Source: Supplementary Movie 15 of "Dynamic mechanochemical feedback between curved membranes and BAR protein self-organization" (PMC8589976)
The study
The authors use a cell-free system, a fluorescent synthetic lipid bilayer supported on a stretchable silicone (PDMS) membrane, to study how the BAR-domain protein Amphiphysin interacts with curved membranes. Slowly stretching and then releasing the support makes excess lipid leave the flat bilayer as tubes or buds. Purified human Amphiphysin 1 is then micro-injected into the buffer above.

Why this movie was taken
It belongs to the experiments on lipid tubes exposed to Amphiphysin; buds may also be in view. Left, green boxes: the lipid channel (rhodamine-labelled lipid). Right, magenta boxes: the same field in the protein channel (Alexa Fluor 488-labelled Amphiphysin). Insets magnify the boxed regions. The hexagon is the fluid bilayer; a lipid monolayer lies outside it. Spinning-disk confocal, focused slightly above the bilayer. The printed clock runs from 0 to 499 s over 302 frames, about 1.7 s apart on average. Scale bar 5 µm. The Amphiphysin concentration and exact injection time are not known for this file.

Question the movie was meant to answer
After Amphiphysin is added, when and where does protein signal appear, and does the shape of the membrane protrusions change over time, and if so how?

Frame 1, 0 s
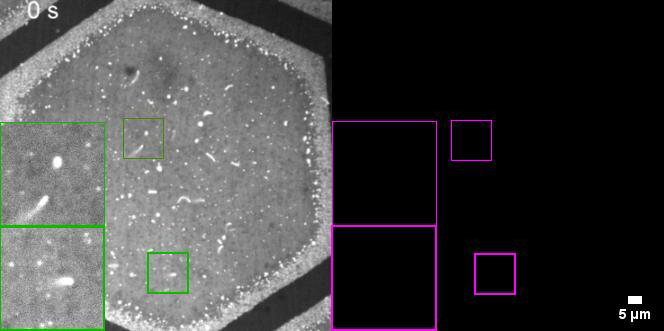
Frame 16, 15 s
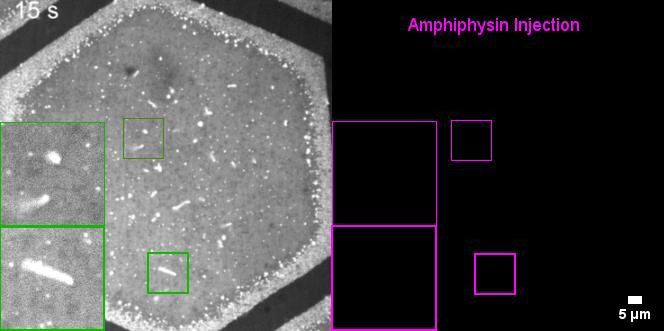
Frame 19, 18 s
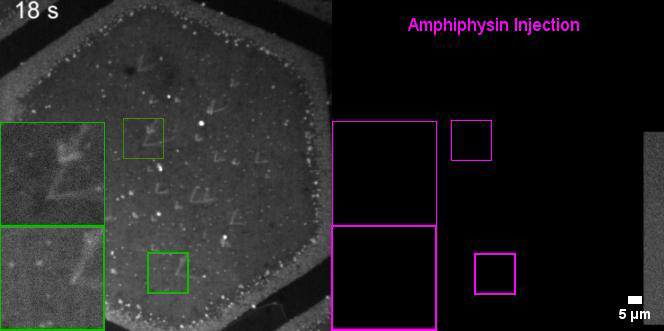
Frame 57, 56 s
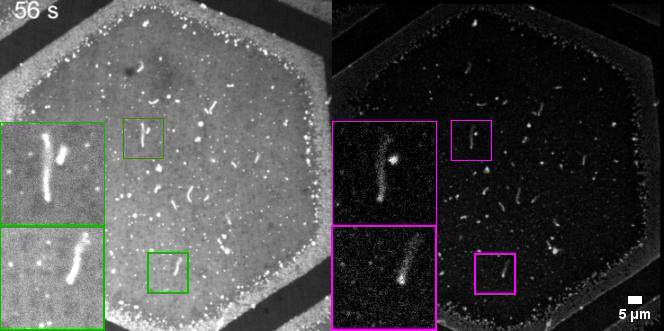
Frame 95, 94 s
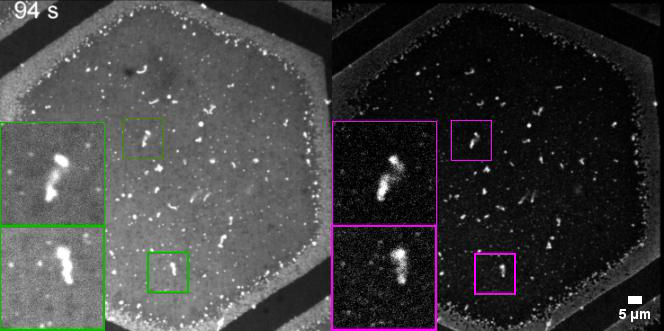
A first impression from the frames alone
Thin tube forms at opposite ends of two protrusions: distal in one, next to the anchor in the other. Seen: in the central protrusion the bright bulge sits at the original bud position and the thin tube is free. In the lower boxed protrusion the stalk tip (about 387-499 s) lies close to the point about which the original filament pivoted at 0-35 s, while the bulge swings free. The stalk therefore probably lies next to the neck, with the bulge distal. Inference: narrow tube may nucleate at the highly curved neck or at a bud's outer surface. Which site wins would decide whether the bulge can still exchange lipid and water directly with the bilayer.

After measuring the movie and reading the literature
One membrane bud tubulates from its free side
In one of five traced buds exposed to a membrane-bending protein, the bulge stayed in place while thin tubes with moving outer ends grew from it, whereas the other four buds swung away on a thin tube fixed at the starting point; whether the tube truly grew from the bud's free side is not settled.

A bud on a supported bilayer is joined to it by a narrow neck. The source paper says Amphiphysin lengthens this neck, so the bulge should swing away on a thin tube whose foot stays put. The first reader noticed two structures in Movie 15 with opposite layouts. The pixels agree on layout. The tests that would prove attachment (z-stacks, bleaching) do not exist for this file, and a brightness test was not decisive.

The central bud is round and still from the start. A tube appears at about frame 135 and reaches about 9.5 um by frames 161-180. Its outer end moves about 2.5 um between frames, the bulge about 0.13 um. Mean bulge position differs by 0.15 um before and after growth, up to 0.5 um in between. A second tube leaves the bulge near frame 173. The bulge then disappears and the tubes stay joined at its site.

The lower structure began as a filament pivoting about one point. After pearling, its thin stalk ends about 0.3 um from that pivot in the frames where an end was found near it (21 of 105 gave none), with the bulge 4.6-5.1 um away. This is neck behaviour.

Across movies I could trace five buds. In four (Movie 9, two in Movie 10, Movie 11) the bulge leaves and the foot stays. The central bud of Movie 15 is the only exception, 1 of 5. The claim covers that one bud.

The paper writes that tubes 'systematically' emerge from the base, that nucleation occurs at necks, and draws this in Figs. 2 and 3. I found no mention of the exception; Supplementary Figures and Note 1 were not available, and the review file was read only by keyword.

Against my reading: tube 1 is brighter than tube 2, by a median of 1.3-1.5 times and 2.0-3.4 times in frames 205-208, and loops appear late. A stuck bulge whose lengthened neck folded into a hairpin could look like this; I give it 25%. For my reading: the early tube never opens into two strands, other frames give ratios near one, and two separate tubes leave the bulge. I give 60% to tubes drawn from a bulge that stayed at its contact.

Seen: the positions and motions. Untested: the cause, the exact start site, and whether the bulge still exchanges lipid or water. The bulge may be an adhered, unfused vesicle. Tubes drawn from vesicle bodies by BAR proteins are known (paper's introduction; free liposomes in PMC4614383), so this is at most a new case of a known kind.

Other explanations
(1) Ordinary neck elongation with the bulge stuck beside its neck, so the neck bows out as a folded loop: about 25%, raised from 12% after a check. For: tube 1 is 1.3-1.5 times as bright as tube 2 by median, 2.0-3.4 times in frames 205-208; loop-like shapes in frames 222-290. Against: ratios near 1 in other frames (0.99 in 187, 1.09 in 200, 1.03 in 202); one smooth line in frames 164-180 that never opens; a second tube leaves the bulge. The ratio is noisy because tube 2 may be out of focus. (2) Tube's far end is a neck sliding in the bilayer: about 7%; the tube feet in four other buds stay put, but the tip's height was not measured. (3) Neighbour overlap about 5%; growth is continuous from the bulge, though the neighbour at (196,140) touches the tubes later. (4) Drift or focus artefact about 3%. Within the main reading, an unfused liposome resting on the bilayer cannot be told from a stuck bud. The lower object began as a filament that pearled, so the two protrusions are not a matched pair.

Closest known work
PMC8589976 (source, opened): same assay and protein; reports and models bud-neck elongation. Left over: one bud in its own Movie 15 that keeps its place and carries two tubes. Its introduction says GUVs with high bound BAR density expel thin protein-rich tubes (its ref. 3, not opened): the nearest known kind. PMC4614383 (opened, keyword passages): amphiphysin/BIN1 turns free liposomes into tubes; same protein family, but EM of free liposomes with no anchor. PMC4750063, PMC4634128, PMC4956757: abstracts only; simulated BAR rods, and I-BAR tubes of opposite curvature.

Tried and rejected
Drift rejected. Census in Movie 15: 6 sites picked, only the central bud carried a long resolvable tube. Census in Movies 9 and 10: 3 and 8 sites picked; one in each ((250,193) and (147,25)) clearly showed an elongating bud, both neck-side; the rest were overlays, crowded or unclear and were not counted. Strand brightness: did not exclude a folded loop. Main-panel threshold of the lower object merged with the green overlay, redone in the inset. Movie 9 boxed-bud tracker locked on a static dot, discarded. Movie 11 tracker jumped to the scale bar from about frame 318, those values discarded. I withdraw my earlier use of frames 181-183 as proof that the tube stands above the plane: height was not measured.

